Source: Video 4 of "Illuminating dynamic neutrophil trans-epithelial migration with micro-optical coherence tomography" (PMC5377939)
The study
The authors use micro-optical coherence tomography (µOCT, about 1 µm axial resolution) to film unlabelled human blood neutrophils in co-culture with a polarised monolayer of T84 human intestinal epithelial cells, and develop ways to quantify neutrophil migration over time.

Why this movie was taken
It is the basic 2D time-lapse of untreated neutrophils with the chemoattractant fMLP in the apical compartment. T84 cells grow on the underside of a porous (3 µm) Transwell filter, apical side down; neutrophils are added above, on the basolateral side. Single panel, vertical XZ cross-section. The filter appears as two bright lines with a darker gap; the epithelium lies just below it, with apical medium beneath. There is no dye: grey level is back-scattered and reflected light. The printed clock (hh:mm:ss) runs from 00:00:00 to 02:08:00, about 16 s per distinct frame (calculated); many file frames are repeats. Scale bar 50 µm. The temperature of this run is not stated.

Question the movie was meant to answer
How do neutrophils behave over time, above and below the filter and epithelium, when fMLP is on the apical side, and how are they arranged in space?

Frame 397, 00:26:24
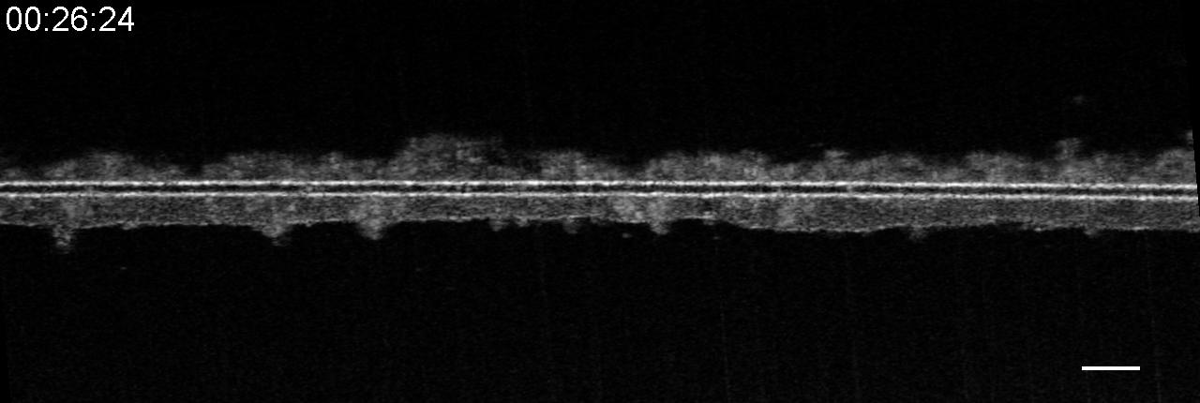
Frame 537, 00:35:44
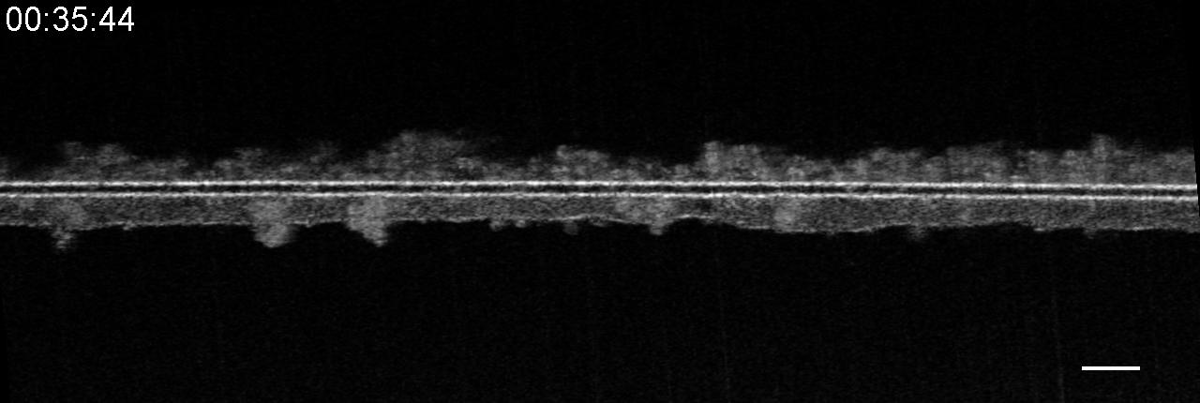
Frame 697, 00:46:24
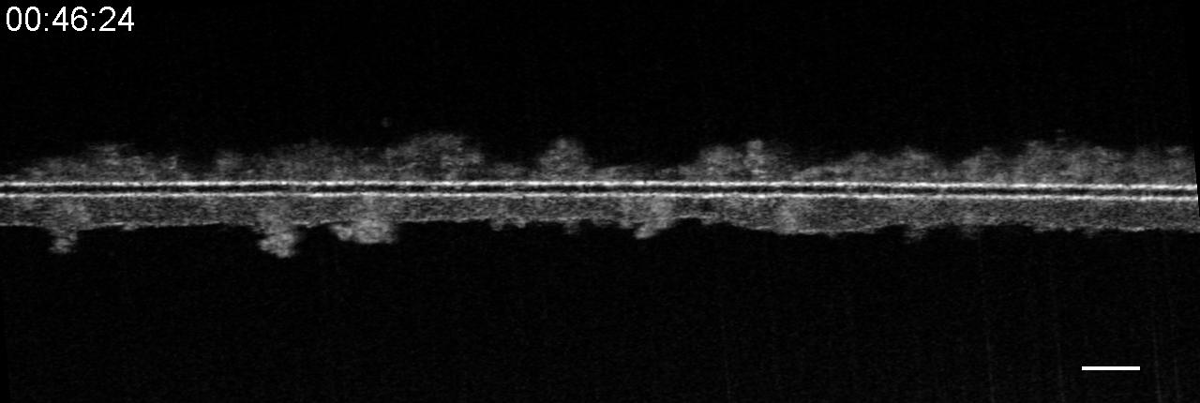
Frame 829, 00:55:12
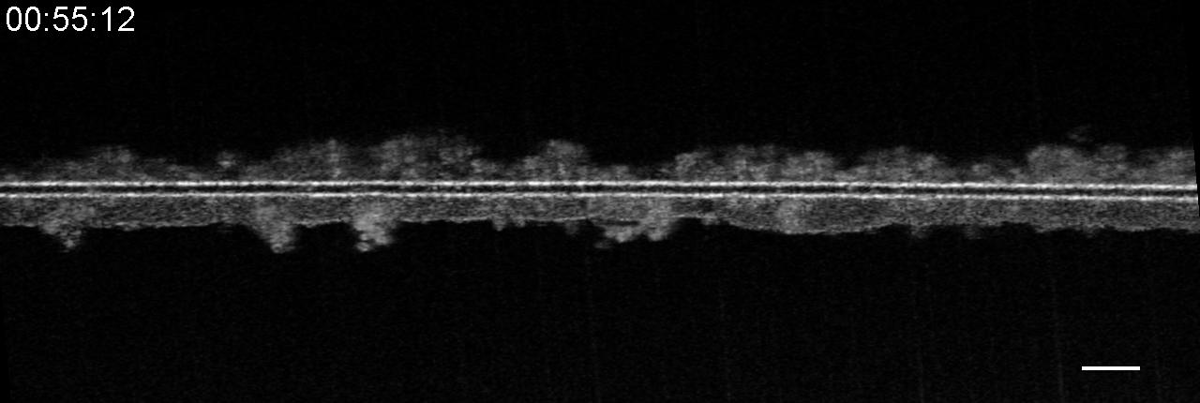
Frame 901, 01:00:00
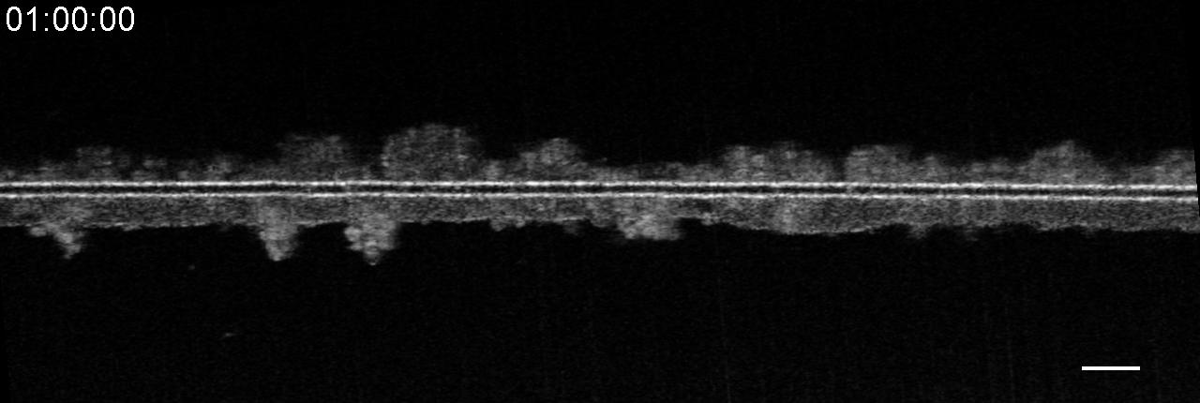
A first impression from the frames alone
A column spans the epithelium for over an hour with almost no apical cluster. Seen: a strong-scatter column is present by about 00:22 and stays at the same place, reaching much of the sheet's depth. Its apical side stays nearly flush until a small cluster hangs there from about 01:45. Neighbouring sites went from column to multicellular bulge within about 20 min. Inference: neutrophils may enter but stall inside the sheet, so the limiting step there would be apical exit rather than entry. A fixed epithelial feature, such as a cluster of dying or granular cells, could mimic this, although the column was not evident at the start.

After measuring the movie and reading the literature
Neutrophil-like column lingers in gut sheet before exit
At one of six spots where a layer of gut cells brightened as if white blood cells had entered, nothing was seen to emerge below for nearly an hour, but a single image slice cannot show whether cells were leaving just beside it.

To reach the gut lumen a neutrophil must enter the epithelium from below its cells, pass between them and cross the apical junction. The first reader proposed that at one site cells entered but stalled at the last step. The tests that would show this (neutrophil label, exit measured in three dimensions, a junction marker) cannot be run on this unlabelled slice, and the delay was found at 1 of 6 columns.

What is seen is sound. The column is absent at the start, rises from 17.6 min, reaches 1.72 times epithelial brightness and stays in place to the end. Columns A, C, D and E appear at 14-17 min with similar brightness, and rounded bodies finally emerge from X, so neutrophils are the best inference and a fixed epithelial patch is unlikely.

Below it, nothing is detected between 18 and 73 min, while the same detector finds cells at B and C and none at two flat controls. First exit is at about 73 min, not 01:45; the bump recedes, returns and becomes permanent from 110 min. X is slowest at all 12 threshold settings (57-106 min, once never reached, against 3-41 min at A, C, D and E). "Within 20 min" fits only some neighbours.

Why it is late is untested. For a hold-up: supply above was not short, the apical edge moved out about 2 µm, and texture turned over slowly at 26-70 min. Against it: that turnover is nearly that of ordinary epithelium, it later resembles the other columns, and the adjacent edge also moved out by about 1 µm. Most important, columns and clusters are often dissociated in this slice: three of nine sites show clusters with no preceding column, and at B the bulge comes first. A slice that misses columns can also miss exits. The column also brightens first at mid-depth and looks oblique, though filter glare weakens this, and in the 3D movie clusters surround a persistent cut-face column. I therefore favour out-of-plane exit, about 60 to 28, and call the reader's inference undecided.

The only other measurable movie, with anti-CD18, has one main site and no long delay.

The source paper shows this movie in Figure 3 and reports clustered entry, with whole-field counts but no per-site timing. Its nearest relative, the airway paper, reports the same sequence; a review separates basolateral from apical adhesion steps. What is left as new is one site's timing.

Deciding test: in the existing 3D volumes, compare for each column its volume inside the sheet with all apical material around it. Only sites empty apically in three dimensions are stalled; ZO-1 and neutrophil labels would then test the junction.

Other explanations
1. True hold-up inside the sheet with apical exit limiting: about 28%. For: flush edge for about 56 min with a full column; slight outward bulge; basolateral supply not short (1.02-1.36 of field mean); texture turnover at 26-70 min slow (correlation at 20 min 0.29, against 0.05-0.16 in basolateral neutrophils and 0.09-0.25 in columns A-E). Against: X is also just below ordinary T84 (0.30-0.41), so slow turnover could be epithelium; at 86-128 min X (0.215) is faster than T84 (0.33-0.59) and close to the columns (0.14-0.20); the bulge at x=812-828 weakens site specificity; 1 site, 1 slice; no junction marker.
2. Fixed epithelial feature or dying/granular T84 cells: about 8%. For: fixed position, slow turnover at 26-70 min. Against: absent before 17 min, timed with the other columns, cells finally emerge.
3. Imaging artefact: about 2%. Flanking controls do not brighten and the column stays put after straightening.
4. Remaining about 2%: other.
Overlapping caution: with lags 17, 31, 31, 38 and 97 min, X may be the tail of ordinary variation, whatever the cause. Sheet thickness does not explain it simply: X about 31 µm, C about 26 µm (fastest), D/E about 20 µm (slower).

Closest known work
Nearest, opened: PMC5377939 (source): same cells, fMLP and movie; entry and exit in clusters. Left as new: only the timing at one site, with its column-to-bulge lag beside five others.
PMC5557980 (opened, passages): same laboratory, µOCT of primary airway epithelium; basolateral clustering, aggregate movement through the layer, apical clusters, shedding. Same sequence; no delayed site in the passages read.
PMC4749818 (opened, passages): review; basolateral JAM/CD47 steps and apical ICAM-1, CD44v6, CD55 steps. Makes a late apical step plausible; no per-site timing in those passages.
PMC10077474 (opened, passages): fMLF-driven migration across T84 by myeloperoxidase; the passages read give no live view inside the sheet.
PMC9239269 (abstract in search only): neutrophils within enteroid monolayers.
Older CD47, JAM-C and CD55 blocking studies are recalled from memory only and were not found by the searches, so they are leads, not tests.

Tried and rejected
First filter-line fit failed at the edges and made false brightening at x>1000; replaced. Raw texture correlation made X look static (0.63 at 20 min), but that was its bright envelope; after high-pass it is 0.29. Lack of basolateral supply: rejected. Sheet thickness as cause: not supported. Site A areas are affected by a pre-existing projection and a poor baseline edge; B was already bright at the start, so its lag is not meaningful.

